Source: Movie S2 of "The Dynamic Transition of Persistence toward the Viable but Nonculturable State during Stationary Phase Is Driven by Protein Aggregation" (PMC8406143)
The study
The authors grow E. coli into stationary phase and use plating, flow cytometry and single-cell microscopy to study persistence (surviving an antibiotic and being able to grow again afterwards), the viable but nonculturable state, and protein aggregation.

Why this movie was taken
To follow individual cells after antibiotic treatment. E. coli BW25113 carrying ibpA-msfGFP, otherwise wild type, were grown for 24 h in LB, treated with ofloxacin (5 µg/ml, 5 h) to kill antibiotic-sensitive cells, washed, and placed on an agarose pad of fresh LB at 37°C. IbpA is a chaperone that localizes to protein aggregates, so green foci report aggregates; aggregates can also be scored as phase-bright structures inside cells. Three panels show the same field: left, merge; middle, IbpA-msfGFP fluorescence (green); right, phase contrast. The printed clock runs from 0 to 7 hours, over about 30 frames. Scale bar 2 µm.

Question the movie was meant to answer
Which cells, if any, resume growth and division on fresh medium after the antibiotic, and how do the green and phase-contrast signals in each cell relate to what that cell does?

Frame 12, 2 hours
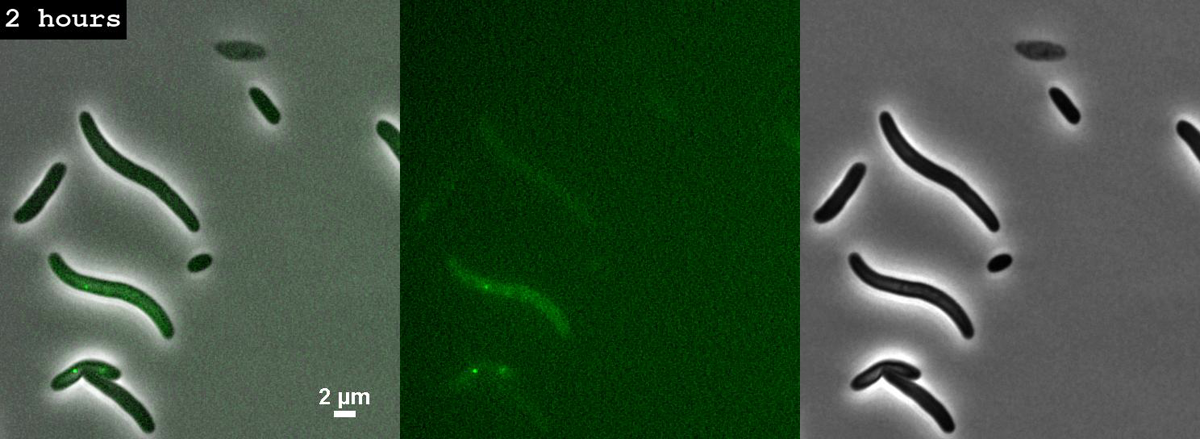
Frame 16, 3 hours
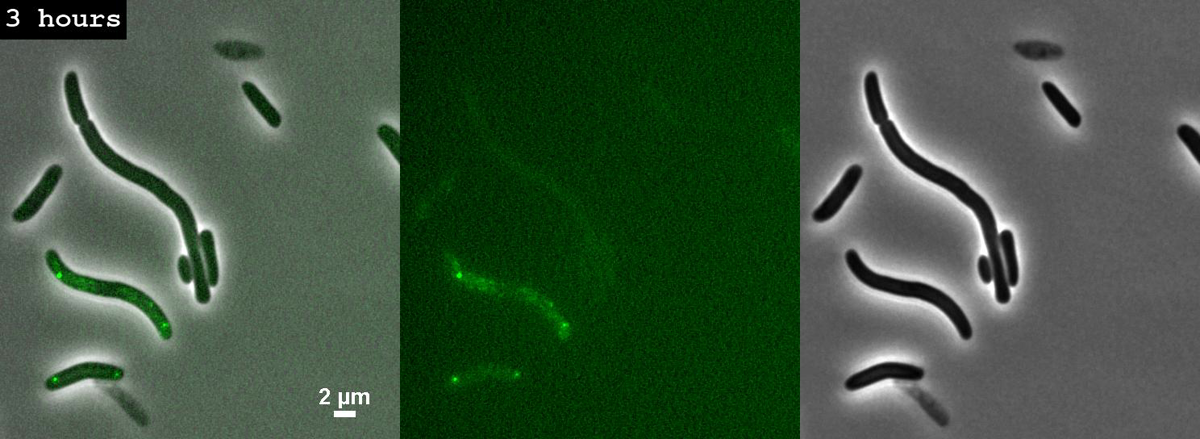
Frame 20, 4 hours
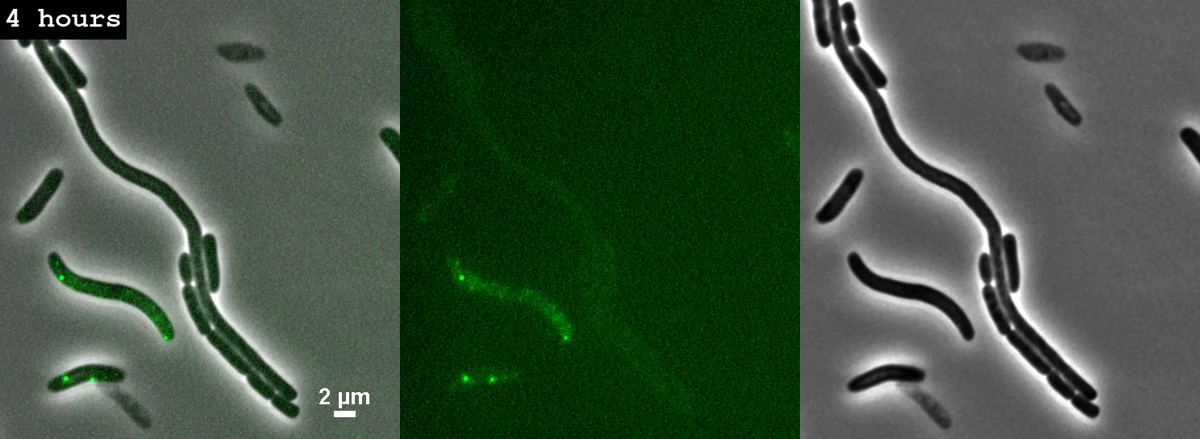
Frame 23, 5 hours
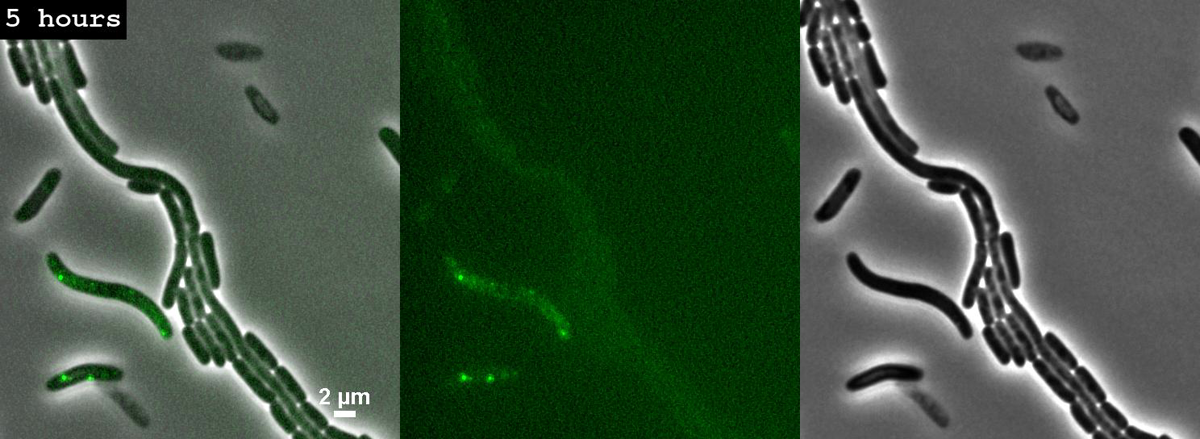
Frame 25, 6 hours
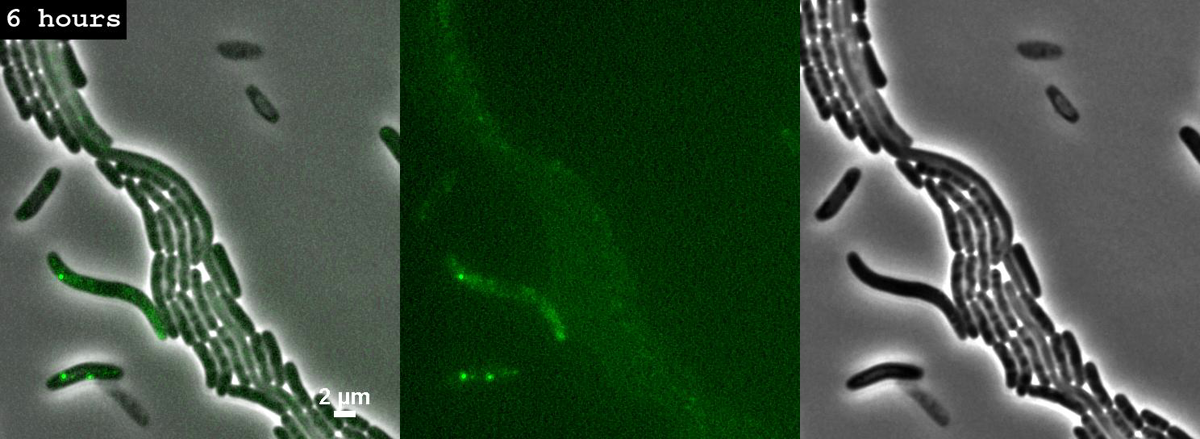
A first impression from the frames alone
IbpA foci wander while the cells first fail, then freeze in place in both cells at about the same time. Seen: in frames 12-17 the two foci of the bent cell change position and spacing from frame to frame (close together, near the poles, close together again), and those of the filament shift along it toward its ends. From about frame 17-18 the foci stay at nearly fixed positions for roughly two hours, in the bent cell even away from its poles. Known: work on bacterial cytoplasm shows large particles move less when metabolism falls (glass-like cytoplasm), and aggregates tend to be confined to nucleoid-free regions. Inference: the freeze could mark the moment an arrested cell loses metabolic activity, an hour or more after growth stops, giving a second transition that phase contrast does not show. Alternatives are growth of the foci, capture at nucleoid-free sites, or early dissolution and re-formation mistaken for movement.

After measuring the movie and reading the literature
Protein clumps wander, then lock in arrested bacteria
In two bacteria that stopped growing after an antibiotic, four glowing protein clumps first moved by up to a few micrometres between pictures and then, within about 45 minutes of each other, nearly stopped for about two hours; why they stopped was not measured.

The cause of this behaviour cannot be tested here: none of the movies carries an energy, viability, DNA or tracer signal. What can be tested is whether the foci stop, and they do.

After ofloxacin, most cells in the field lengthen on fresh medium and then fail. Two of them, a bent rod and a filament, make new bright IbpA foci at frames 11-14, when elongation has nearly ended (filament 146 px at frame 10, 151 at 11, about 155 later). All 4 bright foci in these 2 cells move and then arrest. In the bent cell, steps are mostly 0.6-3 um per 15 min until frame 17-18 and at most 0.13 um in frames 19-27. The distance between its foci, immune to drift, swings between 2.0 and 6.5 um and then holds at 2.8-2.9 um. In the filament the left focus stops at frame 15-16. The right one slows at frame 17 but keeps a noisy 0.05-0.46 um, so 3 of 4 meet a strict criterion. The arrest is staggered over about 45 min; with two cells, no shared trigger can be claimed. Drift, focus, repeated frames and colony contact do not explain it.

It is not special to killed cells. In Movie S1, a starved colony without antibiotic, 2 of 3 foci move until about frame 36 and are fixed from about frame 40; the third is nearly still from about frame 21. In Movie S3, foci in 3 of 3 cells that do not regrow are static throughout.

Loss of cytoplasmic fluidity is my leading guess, at about 45%. IbpA-msfGFP stops rising before or at the lock. Against it, the same plateau appears in a third, faint cell; phase darkening occurs in the filament but not the bent cell; dim static foci occur in only one cell; and one bent-cell focus brightens exactly as it locks, which favours aggregate growth. Capture between nucleoids is equally open.

The source paper's passages and figures that I examined (Fig 2, Fig S1) treat intensity and regrowth, not movement. The nearest known work, PMC2957392, already shows IbpA foci that move and then become fixed; particle motion is known to depend on metabolism and crowding. What remains is the timing in two failing cells after a fluoroquinolone: a new case of a known kind. Fast tracking with an inert tracer, an ATP sensor and labelled DNA would decide between the causes.

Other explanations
1. Growth or maturation of the aggregates (about 27%). For: bent-cell foci brighten to frame 20 (about 1700 to 6000, and 2300 to 5200), and focus 2 jumps from 3399 to 4821 exactly at its lock, frames 17-18; S1 foci gain phase contrast gradually over the same and later period. Against: the left filament focus is about constant (4333, 4300, 4964 at frames 14-16) as it locks, but it is near display saturation, so this is weak.
2. Capture at nucleoid-free gaps or poles (about 23%). For: one filament focus ends at a pole; a central dim gap and stable mottling appear by frames 14-17; S1 focus A sits still at a cell end while others move. Against: foci crossed or left similar sites earlier. No DNA label, so not excluded.
3. Dissolution and re-formation mistaken for movement (about 4%). Number is stable once formed and foci brighten; sampling cannot exclude it.
4. Drift, focus, repeated frames or colony pressure (about 1%): excluded by the checks above.
The near coincidence of two cells may be chance; 2 cells with a 45 min spread cannot show a common trigger.

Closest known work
Nearest, opened in part: PMC2957392. IbpA-YFP foci in stationary-phase E. coli on LB pads move from pole to pole, then stop where they meet an immobile PdhS-mCherry aggregate; large polar clusters in late stationary phase do not move. Same: moving then fixed IbpA foci. Differs: overproduced foreign protein, capture by a visible aggregate, no antibiotic. Left as new: the timing of the stop, after growth has ceased, in 2 cells that failed after ofloxacin, without a visible capture partner.
PMC7522891, opened in part: aggregate mobility under sub-lethal antibiotics follows crowding; it summarises Parry et al. 2014 on metabolism-dependent motion. Different probe, 10 s lags, living cells. Parry 2014 was not available under the id tried.
PMC3636022, opened in part: diffusion and nucleoid crowding place IbpA aggregates in healthy cells.
PMC8055701, opened in part: fluoroquinolones cause cytoplasmic condensation; no focus tracking in the passages read.
PMC11575346, opened in part: ciprofloxacin causes TisB-dependent IbpA-msfGFP aggregates, and TisB depletes ATP; no motion in the passages read.
PMC13386906, review, opened in part: aggresomes turn gel-like with deeper dormancy (internal fluidity); cites PMC11770139, not opened.
PMC13707461, review, opened in part: glass-like cytoplasm in inactive cells.

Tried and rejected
Drift, focus, repeated frames and colony pressure as causes. Fine texture of the filament as an independent tracer: weak rise, noise-limited. The faint left cell as a third case: spots too dim to track. Phase darkening as a common cause: filament only. Simultaneous lock: rejected, staggered. S1 phase contrast as proof that locking comes before phase brightness: foci were ranked by brightness per frame and the rise is gradual, so order is unresolved; I drop that claim from the first version. The first S1 tracker failed and was replaced by pairwise distances. In S1, the BC distance still creeps from about 22 to 26 px over later frames, slow colony change or slow motion. Searches 18, 20, 24, 25 found no paper on focus locking in antibiotic-killed cells; the search covers titles and abstracts only.

